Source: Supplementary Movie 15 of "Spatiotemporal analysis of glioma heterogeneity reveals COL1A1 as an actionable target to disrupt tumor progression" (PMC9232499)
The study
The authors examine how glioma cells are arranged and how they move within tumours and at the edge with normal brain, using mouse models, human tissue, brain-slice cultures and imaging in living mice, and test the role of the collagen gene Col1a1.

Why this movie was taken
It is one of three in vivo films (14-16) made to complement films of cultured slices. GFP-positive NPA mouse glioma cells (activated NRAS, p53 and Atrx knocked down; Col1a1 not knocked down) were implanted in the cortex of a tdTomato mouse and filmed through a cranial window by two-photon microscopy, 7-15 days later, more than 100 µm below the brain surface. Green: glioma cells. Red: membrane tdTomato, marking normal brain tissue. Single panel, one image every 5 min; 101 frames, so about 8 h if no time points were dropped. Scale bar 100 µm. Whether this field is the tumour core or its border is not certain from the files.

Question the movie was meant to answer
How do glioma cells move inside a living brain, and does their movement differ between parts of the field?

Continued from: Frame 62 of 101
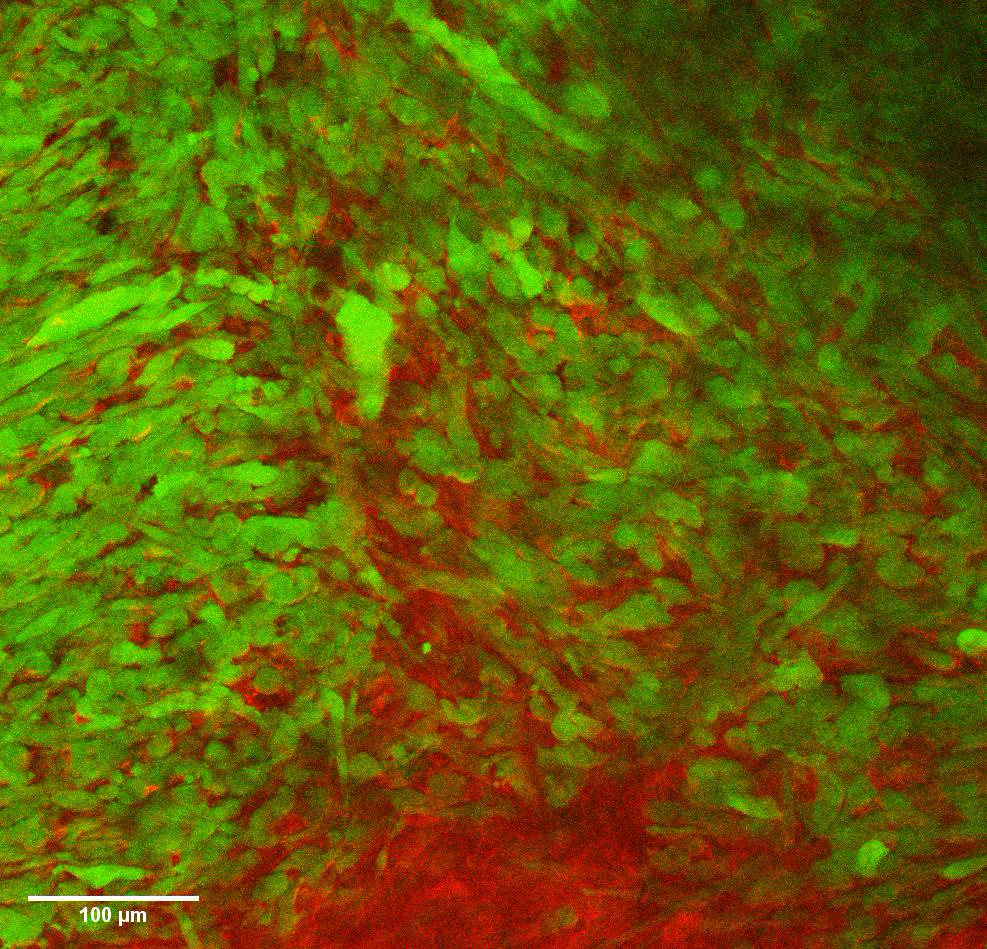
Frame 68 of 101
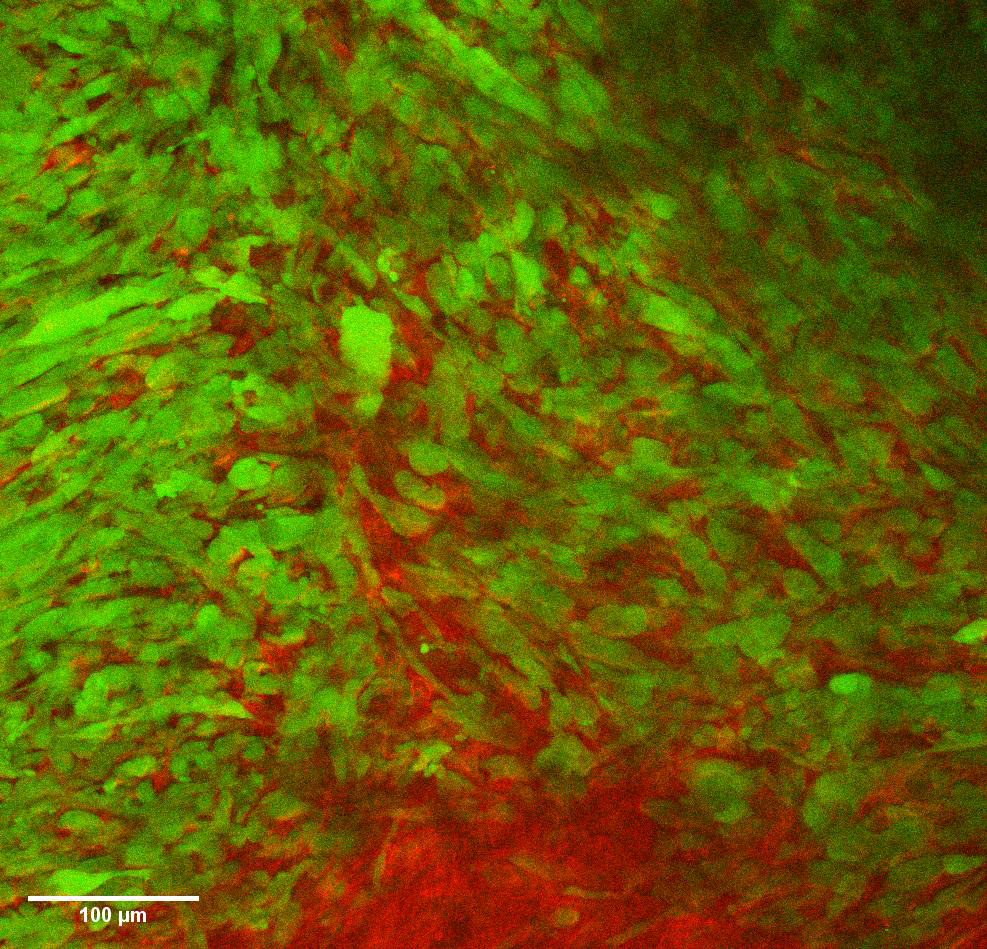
The anchored cell at the flank-wedge border is now changing shape at its tail without travelling. Over half an hour, mostly in the last 10 minutes, the tail shortens and narrows to a neck with a small knob, while the body holds its position. The cell may be retracting or shedding the tail, though tilting, as seen earlier, remains possible.

Beside it, a round glioma cell shrinks and gives way to a cluster of small round bodies, which fits blebbing or apoptosis better than division. The beaded row nearby instead becomes two ovals, then ragged, elongated cells, so my fragmentation reading was probably wrong.

In the flank, a spindle shortens into a smooth oval, a new but unproven candidate for mitotic rounding. The large flank cell's tip barely advances, and the migrating cell can no longer be followed, so sustained streaming is not established. The tdTomato ring around a deeper glioma cell disappears, making a fixed vessel unlikely there unless focus changed. The wedge persists.

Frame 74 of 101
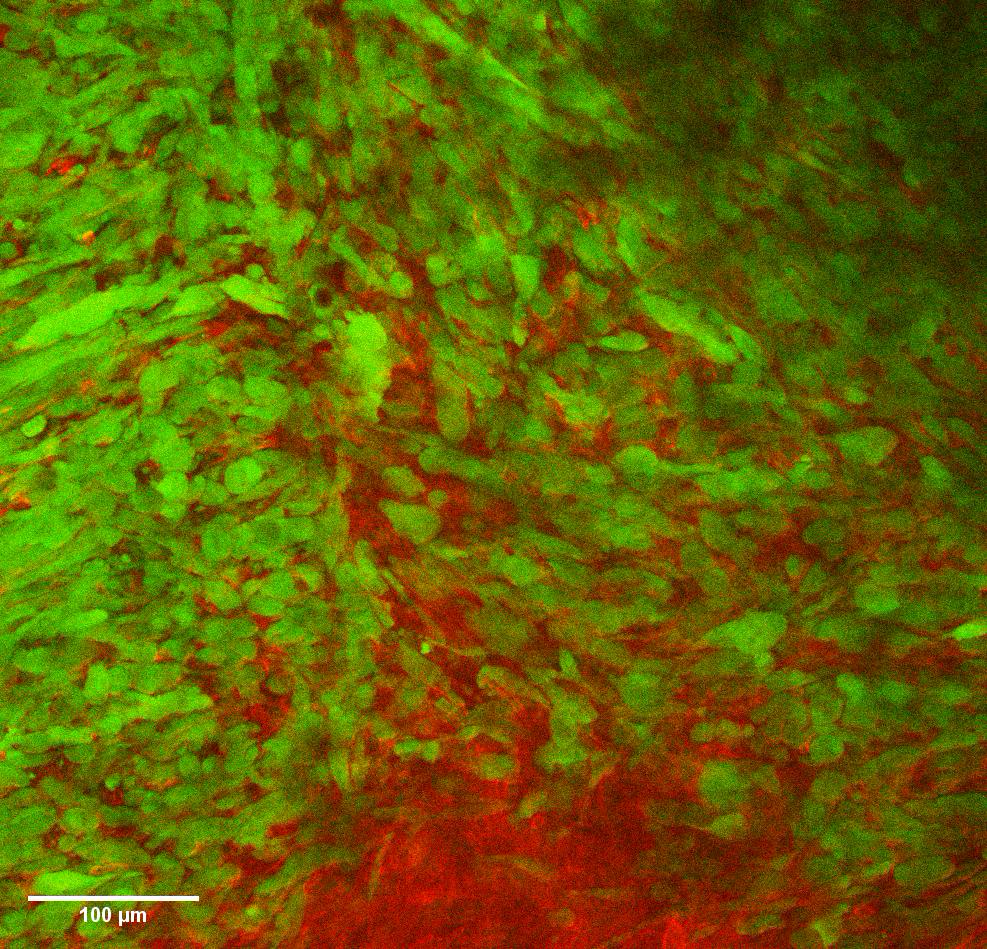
Glioma cells in the packed flank may be moving both ways along their shared axis. Between the large flank cell and the anchored cell, a bright ragged cell becomes a smoother, slender profile whose tip shifts roughly 10 µm toward the wedge, opposite to the earlier migrating cell. The anchored cell and the large cell stay put, so drift is unlikely; if extension or a neighbour entering the plane is not responsible, this weakens the idea of a one-way stream.

Beside the anchored cell, a GFP-free space about 10 µm wide, present for more than two hours, becomes framed by a bright glioma rim within 10-15 minutes. Its long persistence argues against a transient vacuole. The glioma cell could be wrapping an unlabelled cell or a small vessel, but tdTomato, which should mark a vessel wall, is not raised around the space.

The anchored cell turns ragged again and its knob blends into its tail, so shedding now looks wrong.

The flank's mitotic candidate rounds without clear daughters. In the oblique domain, a bright oval cell fades while its bright neighbour persists, so it probably died or left the plane. A tdTomato-bright flank cell reshapes in place, perhaps a macrophage. The wedge persists, but its neck is narrower than at the start, with glioma cells in formerly host-rich tissue; a slow depth change could contribute.

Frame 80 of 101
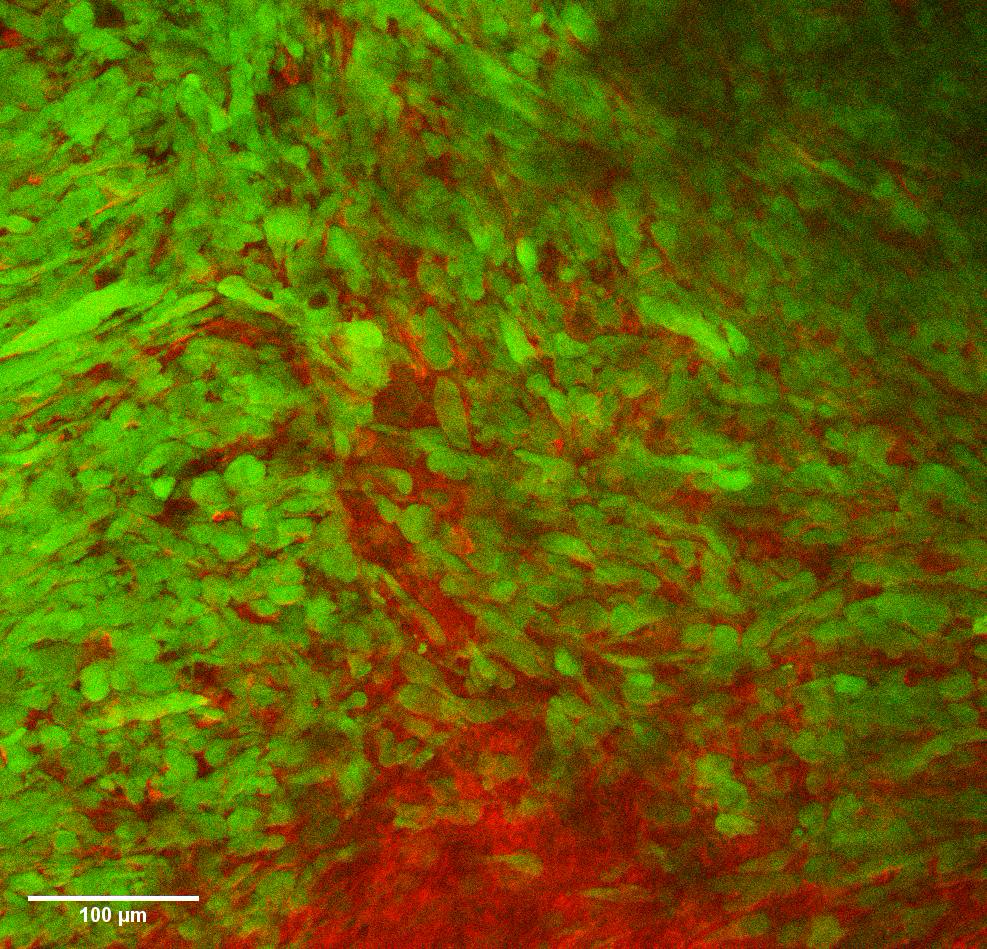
The glioma cells keep changing shape and exchanging neighbours, but this half hour adds no support for directed streaming. The ragged cell beside the anchored cell becomes a smooth, tapered profile with both ends nearly stationary, so its apparent movement toward the wedge did not continue and my two-way-motion reading is weaker.

The anchored cell loses its ragged outline within 15-20 minutes. Its rounded end then stays bright while its lower body dims, mostly in the last 5-10 minutes, probably by tilting out of plane again or by thinning. Beside it, a tdTomato-rich space becomes broader and sharper. The GFP-free space nearby persists with little change.

Between the anchored cell and the bright spindles of the oblique domain, a tailed cell gives way to a stretched profile, then two compact bodies. A slender cell appears behind the first body before the end, so neighbours arriving fits better than division. In the oblique domain, a plump lobed cell and a rounded cell disappear while the bright spindles hold position, again indicating local turnover or depth changes. The wedge persists.

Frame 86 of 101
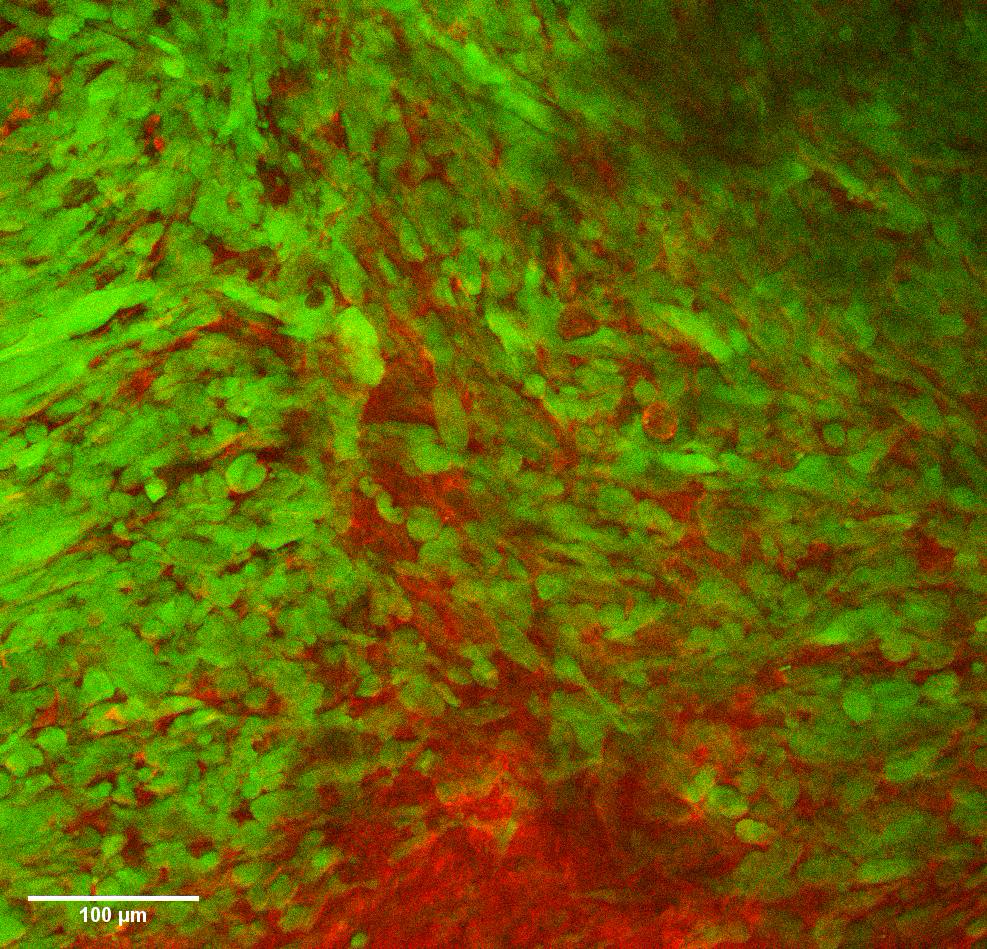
Host cells are now moving through the packed flank faster than the glioma cells around them. A tdTomato-bright body reaches a small, angular glioma cell, overlaps it for about 5-10 minutes, then moves off and is lost from view. The glioma cell remains, so this was brief contact rather than engulfment. If it is one body throughout, it covers about 25 µm in 5 minutes both before and after the contact. Some 5 µm/min fits an infiltrating leukocyte better than a microglial cell body: in infected mouse brain, CD45-positive immune cells crawled at 3-8 µm/min, while microglial processes extended at about 1.5 µm/min (PMC9765297). The label itself cannot identify it. In the oblique domain, a round cell outlined by tdTomato becomes distinct in the last 10-15 minutes, perhaps another immune cell or one entering focus.

The anchored cell's dim lower body brightens again within 10-15 minutes, making the whole cell a smooth oval without travelling; tilting therefore explains its earlier dimming better than thinning. Its tapered neighbour fades at the end with no clear displacement, again giving no support for streaming.

A round flank cell shows a dark line across it, possibly a chromosome plate or the boundary between two cells, but no daughters separate. The GFP-free space persists. The wedge's base persists, while glioma cells now interrupt its narrow neck.

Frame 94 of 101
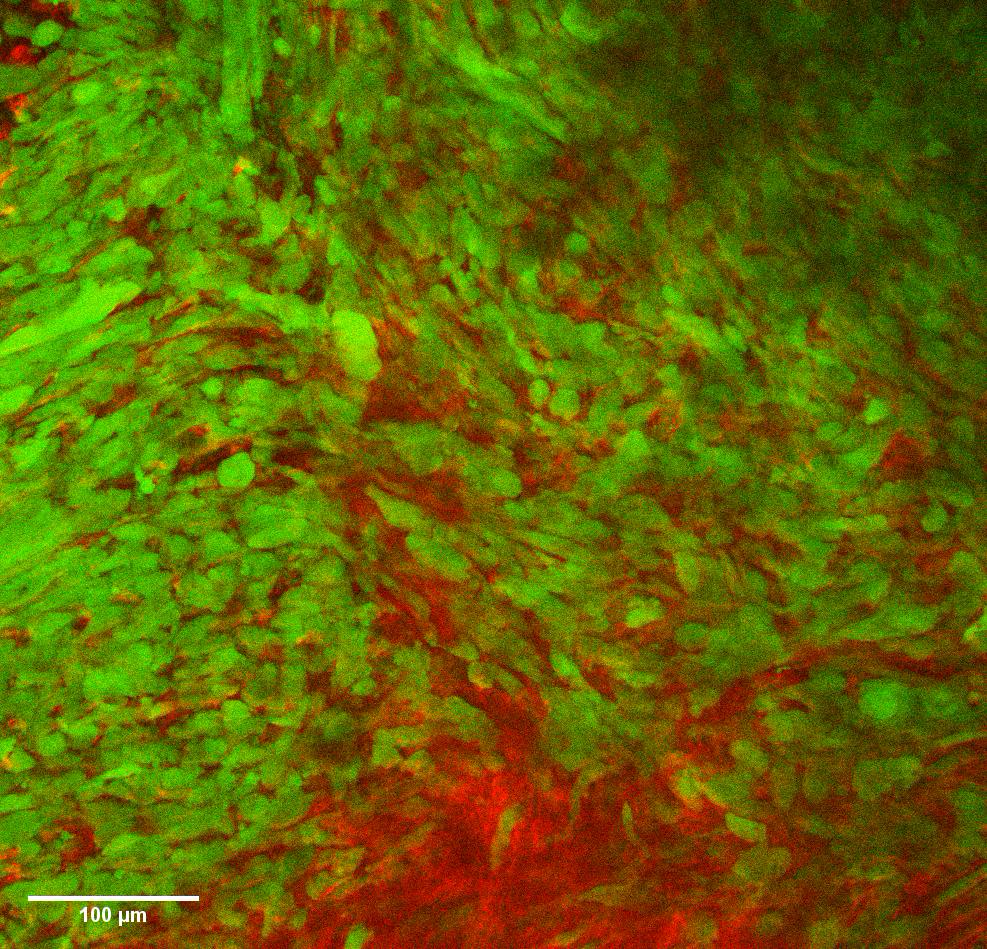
The small glioma cell that the tdTomato-bright body touched earlier is now breaking up. Its angular outline becomes lobed within about 15 minutes, then ragged, and ends as a cluster of small bright bodies while neighbours stay intact, which fits apoptotic blebbing. tdTomato signal mixes with the fragments only at the end; a phagocyte may be clearing debris, but whether the earlier contact caused death is unknown.

The round flank cell stays whole over 40 minutes as its dark line fades, making a boundary between two cells unlikely. Mitotic arrest or a rotating chromosome plate remains possible, but no division is shown.

At the border, a lobed glioma cell in the wedge stretches into a pointed spindle along the wedge's axis, mostly in the last 20 minutes, possibly polarising to move through host tissue. Spindles also become clearer deeper in the wedge, where a tdTomato-positive band sharpens, so a small depth change could contribute. The anchored cell stays put, and the GFP-free space loses its clear rim, which weakens a stable vessel there.

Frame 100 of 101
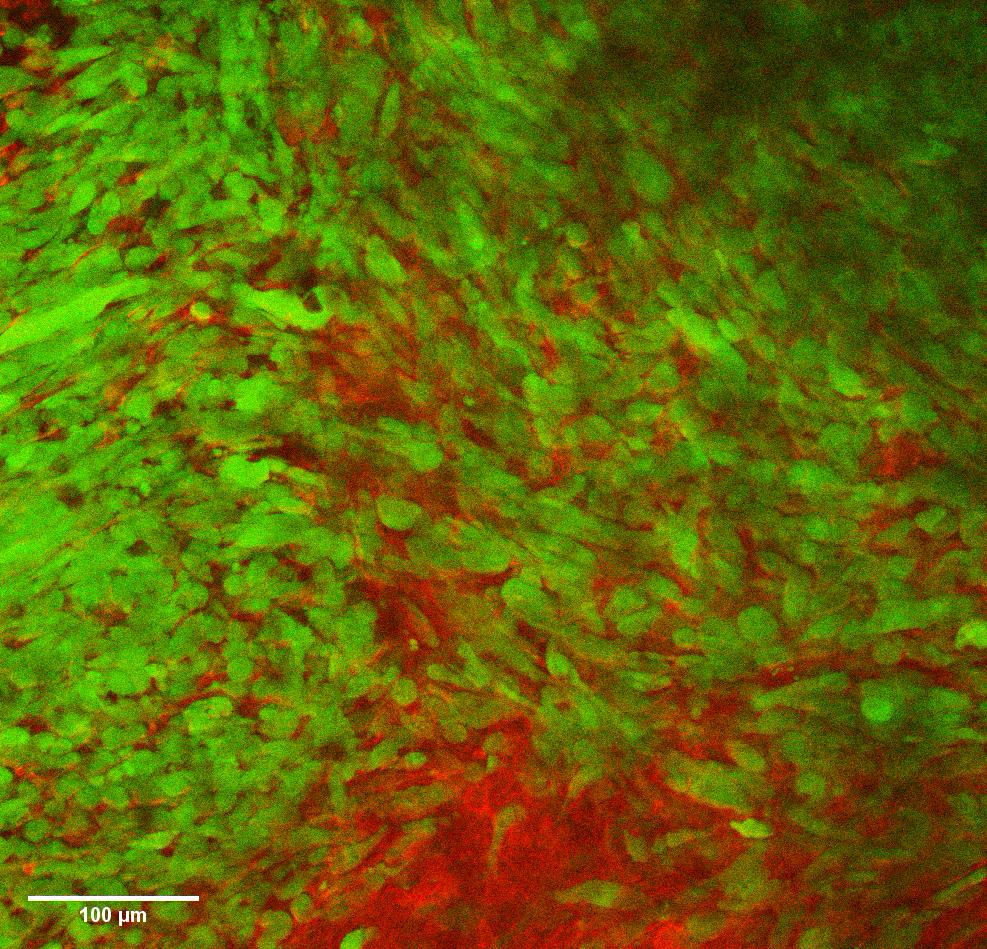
The anchored glioma cell is lost from the flank-wedge border without visibly migrating, rounding or fragmenting. It is intact for the first 5 minutes, dims over the next 5 and is gone 5 minutes later, leaving tdTomato-rich host tissue in its place. Many cells across the field are replaced at the same time, so a depth shift is the likeliest explanation; the large flank cell stays visible, perhaps because it is thicker.

Beside the lost cell, a glioma cell again shows a clear curved end around the GFP-free space. That weakens my last argument against a stable structure there: it may be wrapping a vessel or an unlabelled cell.

The round flank cell becomes lobed and spreads sideways without forming daughters, further weakening mitosis. The dying cell's fragments dwindle, consistent with clearance or loss from the plane. The border spindle gives way to a rounded profile, so sustained invasion by that cell is unsupported. The flank's alignment persists. The wedge survives mainly as its broad base, with glioma cells and only islands of host membrane where its neck was; invasion or the depth shift could explain this, so directed advance is still unproven.

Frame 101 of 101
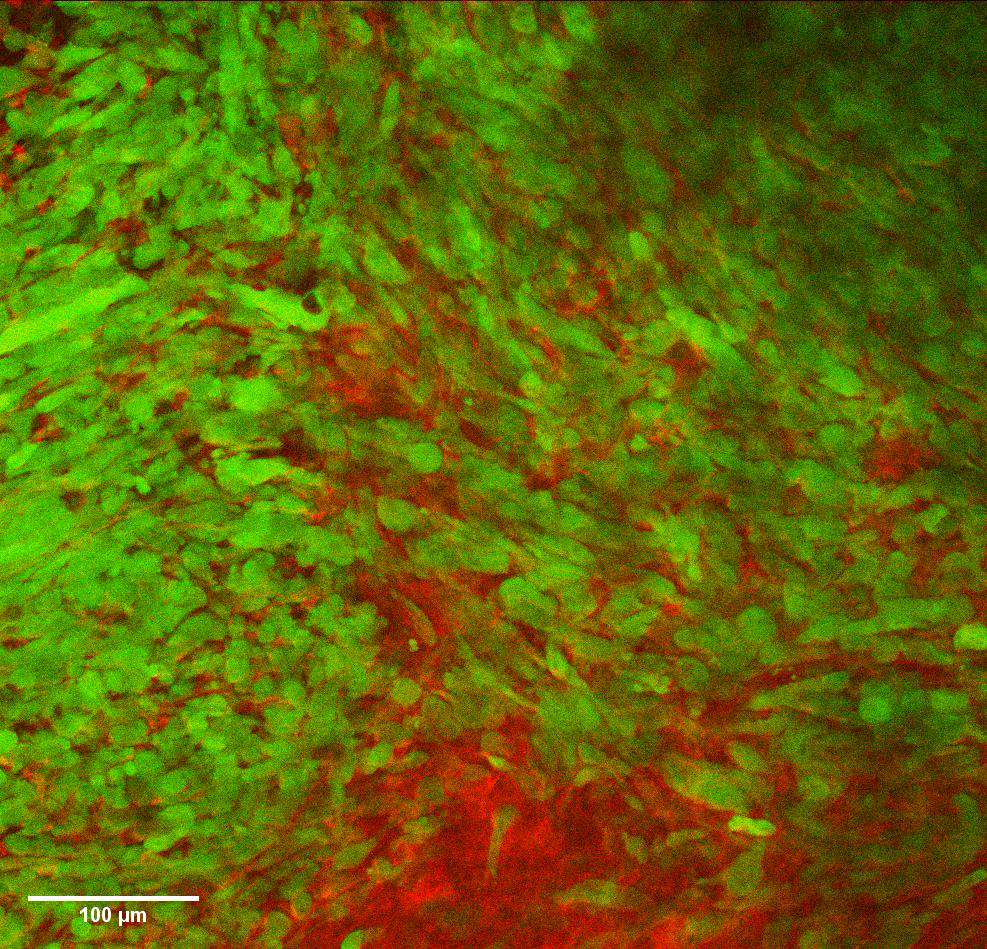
The glioma tissue ends the film with each domain's alignment intact while individual cells keep changing. Over this last 5 minutes, the large flank cell and the glioma cell curved around the GFP-free space both hold their places. The space stays sharp, so it is probably a real enclosure rather than passing noise, though still not identifiable as a vessel.

Around them, a small round glioma cell outlined by tdTomato vanishes and several oval flank cells are replaced. At the roughly 1 µm/min measured earlier, a cell would move only about 5 µm, less than its own width, so a slight depth change probably explains much of this turnover. Glioma cells within the wedge keep their positions over these minutes. A lobed flank cell broadens without forming daughters.

Across the whole film, cells that could be followed for half an hour moved at a similar median net speed in every region, about 7-8 µm/h, and mainly along their own domain's axis: flank cells along the flank axis, oblique cells along the oblique one. Cells went both ways along these axes, with a slow bias of about 3 µm/h shared by both domains, which tissue drift could explain. The host wedge has lost its narrow neck, but invasion and a depth change cannot be told apart. Sustained streaming is not shown.

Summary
These NRAS-driven glioma cells form tissue domains that keep their alignment while individual cells reshape, move and die. A packed flank and an oblique domain keep different axes throughout, while a tdTomato-rich host wedge between tumour regions gradually loses its narrow neck. Shared alignment probably lets cells slide past neighbours without disrupting the domains.

- About 1-2 h: flank cells exchange visible neighbours while rounded cells in the oblique domain stay put.
- 2.5-4.5 h: processes at the border extend and retract, a rounded oblique cell shrinks to a remnant, and a wedge cell blebs into fragments, probably apoptosis.
- 3.5-5 h: two flank cells shift away from the wedge; one migrates about 30 µm in half an hour, then is lost.
- 6-7 h: apparent opposite movement does not continue, and a fast host cell briefly touches a glioma cell.
- About 7.5 h: that glioma cell fragments.
- 8.3 h: alignment remains, but host-rich tissue around the wedge has fallen by about a quarter to 60%, depending on how brightness is corrected, and its neck is reduced to islands. Invasion or a slow depth change could explain this.

No division was confirmed.

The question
Partly answered. Cells that could be followed for half an hour moved at a median net 7-8 µm/h in every region, so speed does not clearly differ between parts of the field. The axis of movement does: flank cells move mainly along the flank axis and oblique cells along the oblique one, in both directions, though tracking elongated cells favours their long axis. Both domains share a slow bias of about 3 µm/h, possibly tissue drift. Frames 56-62 show the best single case: one flank cell moves at about 1 µm/min beside an anchored cell. Flank cells are replaced in view faster (frames 13-24), which crowding and small size could explain. Streaming, swarming and net invasion are not established: about 40% of tracks were lost within half an hour, and depth shifts mimic movement (frames 95-97). Two sister in vivo films keep their structure much better over an hour, so this field has either more motile cells or a less stable plane. Core or border remains uncertain.

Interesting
1. Stepwise extension. If it is one cell, the large flank cell's tip extends roughly 45 µm between frames 38 and 62, in bouts separated by pauses. Its rear shifts only about 20 µm the same way by frame 101, little more than the mean movement of tracked flank cells, so rear retraction is unproven. Confidence: moderate for extension, low for migration. Test: sparse labelling, z-stacks and myosin II inhibition.

2. Host contact before death. A tdTomato-bright body moving at about 5 µm/min touches a small glioma cell at frames 82-83, and that cell fragments by frame 94. A leukocyte may sense or trigger dying cells, or the contact may be coincidental. Confidence: moderate for death, low for a link. Test: CD45, Cx3cr1 and caspase-3 reporters, then depletion of the responsible cell type.

3. A lasting GFP-free space. A dark space about 10 µm wide is traceable from frame 44 to the end, moving about 20 µm, and a glioma cell curves around it from about frame 71. It lacks the tdTomato-bright wall of vessels in the sister films, which favours an enclosed unlabelled cell, but an obliquely cut capillary is not excluded. Confidence: moderate that it is real, low on identity. Test: intravenous dextran with z-stacks, then CD31 staining.

